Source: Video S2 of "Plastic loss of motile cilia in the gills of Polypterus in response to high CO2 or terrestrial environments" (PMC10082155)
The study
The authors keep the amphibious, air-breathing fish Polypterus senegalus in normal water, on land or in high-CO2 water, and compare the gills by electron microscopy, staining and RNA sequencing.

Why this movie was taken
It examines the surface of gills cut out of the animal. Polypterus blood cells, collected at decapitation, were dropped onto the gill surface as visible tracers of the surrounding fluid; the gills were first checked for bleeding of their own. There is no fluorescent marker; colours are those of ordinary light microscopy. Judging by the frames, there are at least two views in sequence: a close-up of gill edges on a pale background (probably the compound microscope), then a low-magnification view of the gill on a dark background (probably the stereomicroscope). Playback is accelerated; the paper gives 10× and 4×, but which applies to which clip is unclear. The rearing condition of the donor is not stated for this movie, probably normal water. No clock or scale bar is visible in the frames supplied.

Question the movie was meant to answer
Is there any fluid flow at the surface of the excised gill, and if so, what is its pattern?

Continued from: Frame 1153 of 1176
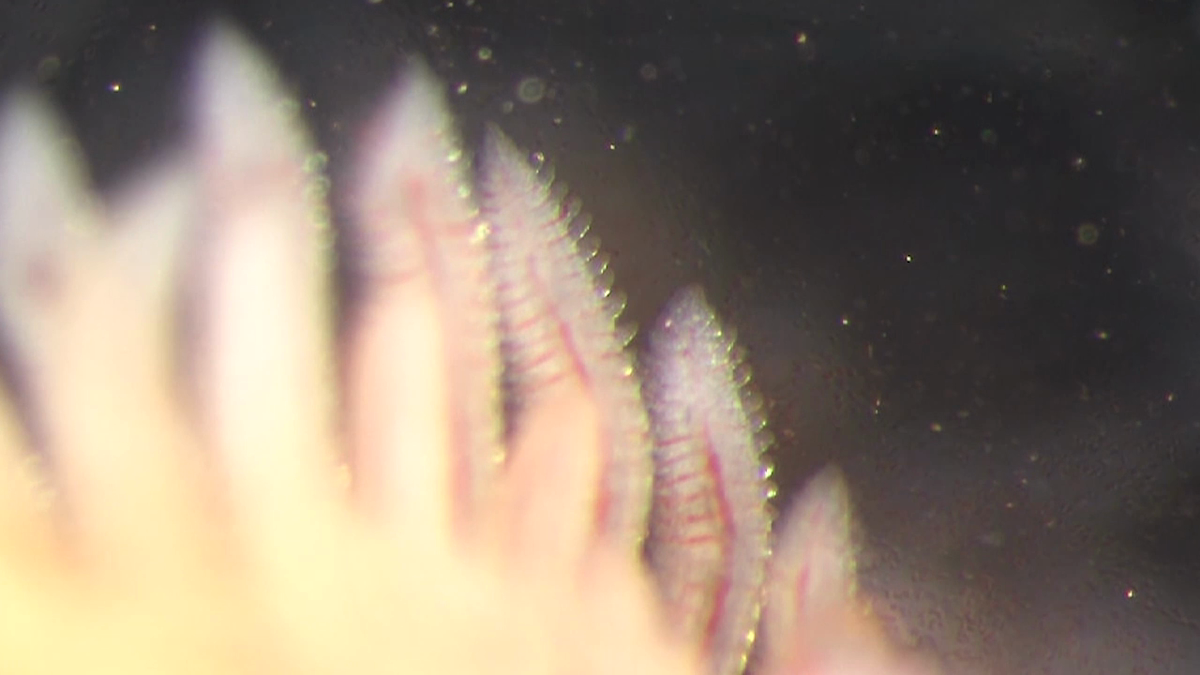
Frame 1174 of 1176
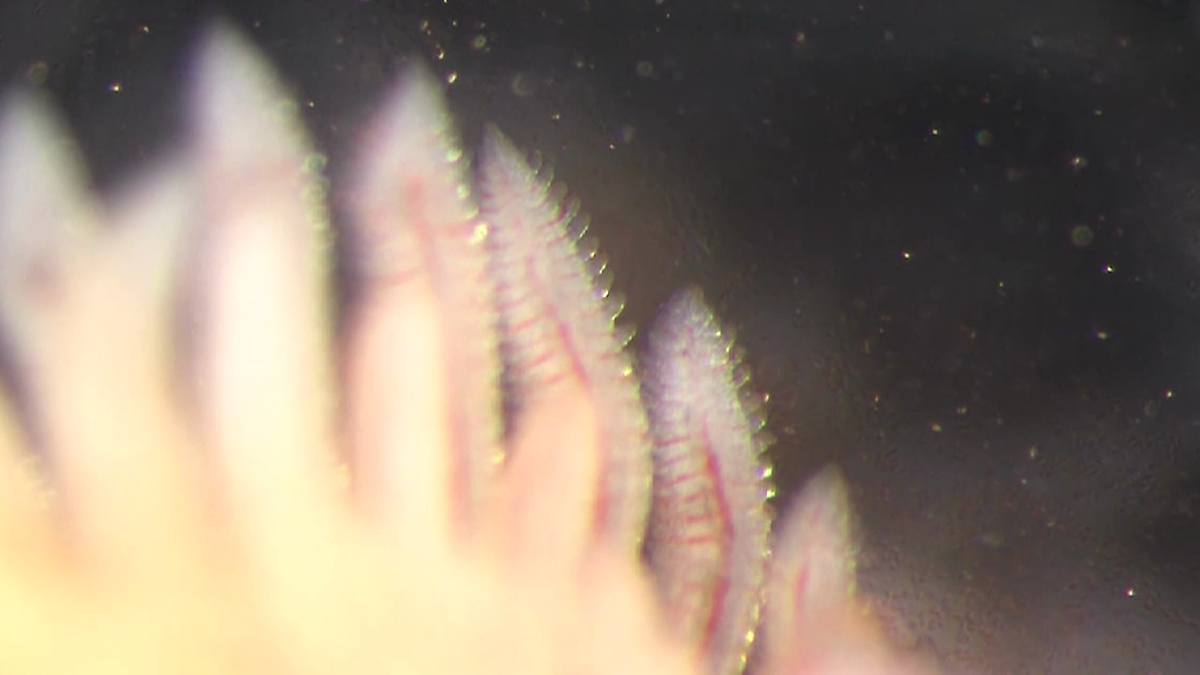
The water beside the gill is still moving unevenly at the end of the recording. A bright particle, probably a blood cell or clump, slides steadily past the tip of the filament next to the best-resolved one and out into open water. Another just beyond it also moves outward, while a defocused particle drifts slowly toward the same tip region. Yet one speck close to the best-resolved filament, like several farther out, scarcely moves, so the current is stronger in some places or depths than in others. No new inflow toward the lamellae can be followed in this short interval.

Taken together, the two recordings support organised flow around excised gill tissue: along and away from the epithelium in the cleft, and outward past filament tips in the whole organ. With pumping absent and the filaments still, beating epithelial cilia are the likeliest motor. Resolving the cilia, or stopping the flow by blocking their beat, would be needed to exclude convection.

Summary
A gill exchanges gases and ions across thin lamellae, so fresh water must keep reaching its epithelium. In life, the mouth and opercular pumps supply it; this excised gill has neither, yet the water beside it moves.

In the close-up (frames 1 to about 858), blood cells travel along the nearer gill edge toward the cleft's wide opening, turn outward, and cross to the opposite edge, veering toward the narrow end. The sense of circulation persists throughout, while the tissue stays still. Speed is very uneven: three cells in turn race past the same low projections at about ten times the mid-cleft pace or more (about 91–103, 703–721 and 763–781), then slow as they leave, whereas others stall beside the tallest projection (445–853).

In the whole-organ view (859–1174), specks approach the lamellae of one filament, while others stream off past filament tips, about three times as fast as distant specks, which creep the same general way. A motor at the epithelium, probably beating cilia, best explains both views. Real durations are unknown, because no clock is visible and playback is accelerated.

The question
The movie answers much of it. It clearly shows fluid moving at the excised gill's surface. In the cleft, flow runs along the epithelium, then away and across; three tracers taking nearly the same fast route make the pattern convincing. Inflow is seen too: one cell is drawn down between the two tallest projections and leaves along the fast strip (593–739). Cells come off the opposite edge at the narrow end (from about 401), as a return would require, but none is followed along that edge. In the whole organ, outflow past filament tips is well supported (859–1174); inflow toward the lamellae rests on fewer specks. No single particle completes the circuit. The motor is not shown: cilia are unresolved, and convection or bath currents remain possible.

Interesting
1. Blood cells linger beside the tallest projection, although one later leaves its notch, and a pale rounded body lifts only slowly out of the gap next to it (1–853). Lamellar shape may create poorly renewed pockets, or ciliary drive may be patchy. The slowing is certain, the cause is not. Map bead speeds against lamellar height and ciliated-cell positions, using high-speed imaging and tubulin staining.

2. Water appears to enter along the lamellar margins and leave at filament tips. This could renew the boundary layer when ventilation pauses, or clear mucus and particles. In corals, beating cilia do soften oxygen extremes at the tissue surface, although total oxygen flux hardly changed [PMC7200650]. I am confident of the outflow, less so of the inflow, and the function is a guess. Track beads in three dimensions, block ciliary beating or use fixed gills, and measure oxygen near the lamellae.

3. Near-surface transport reaches about ten times the mid-cleft pace, but only in one strip that keeps its place throughout the close-up. A fixed patch of ciliated cells is the likeliest cause; flow squeezed between projections, or a difference in depth, could contribute. My confidence in the speed is high, in the cause moderate. Measure velocity profiles at known depths, then repeat them after adding neurotransmitters or high CO2.

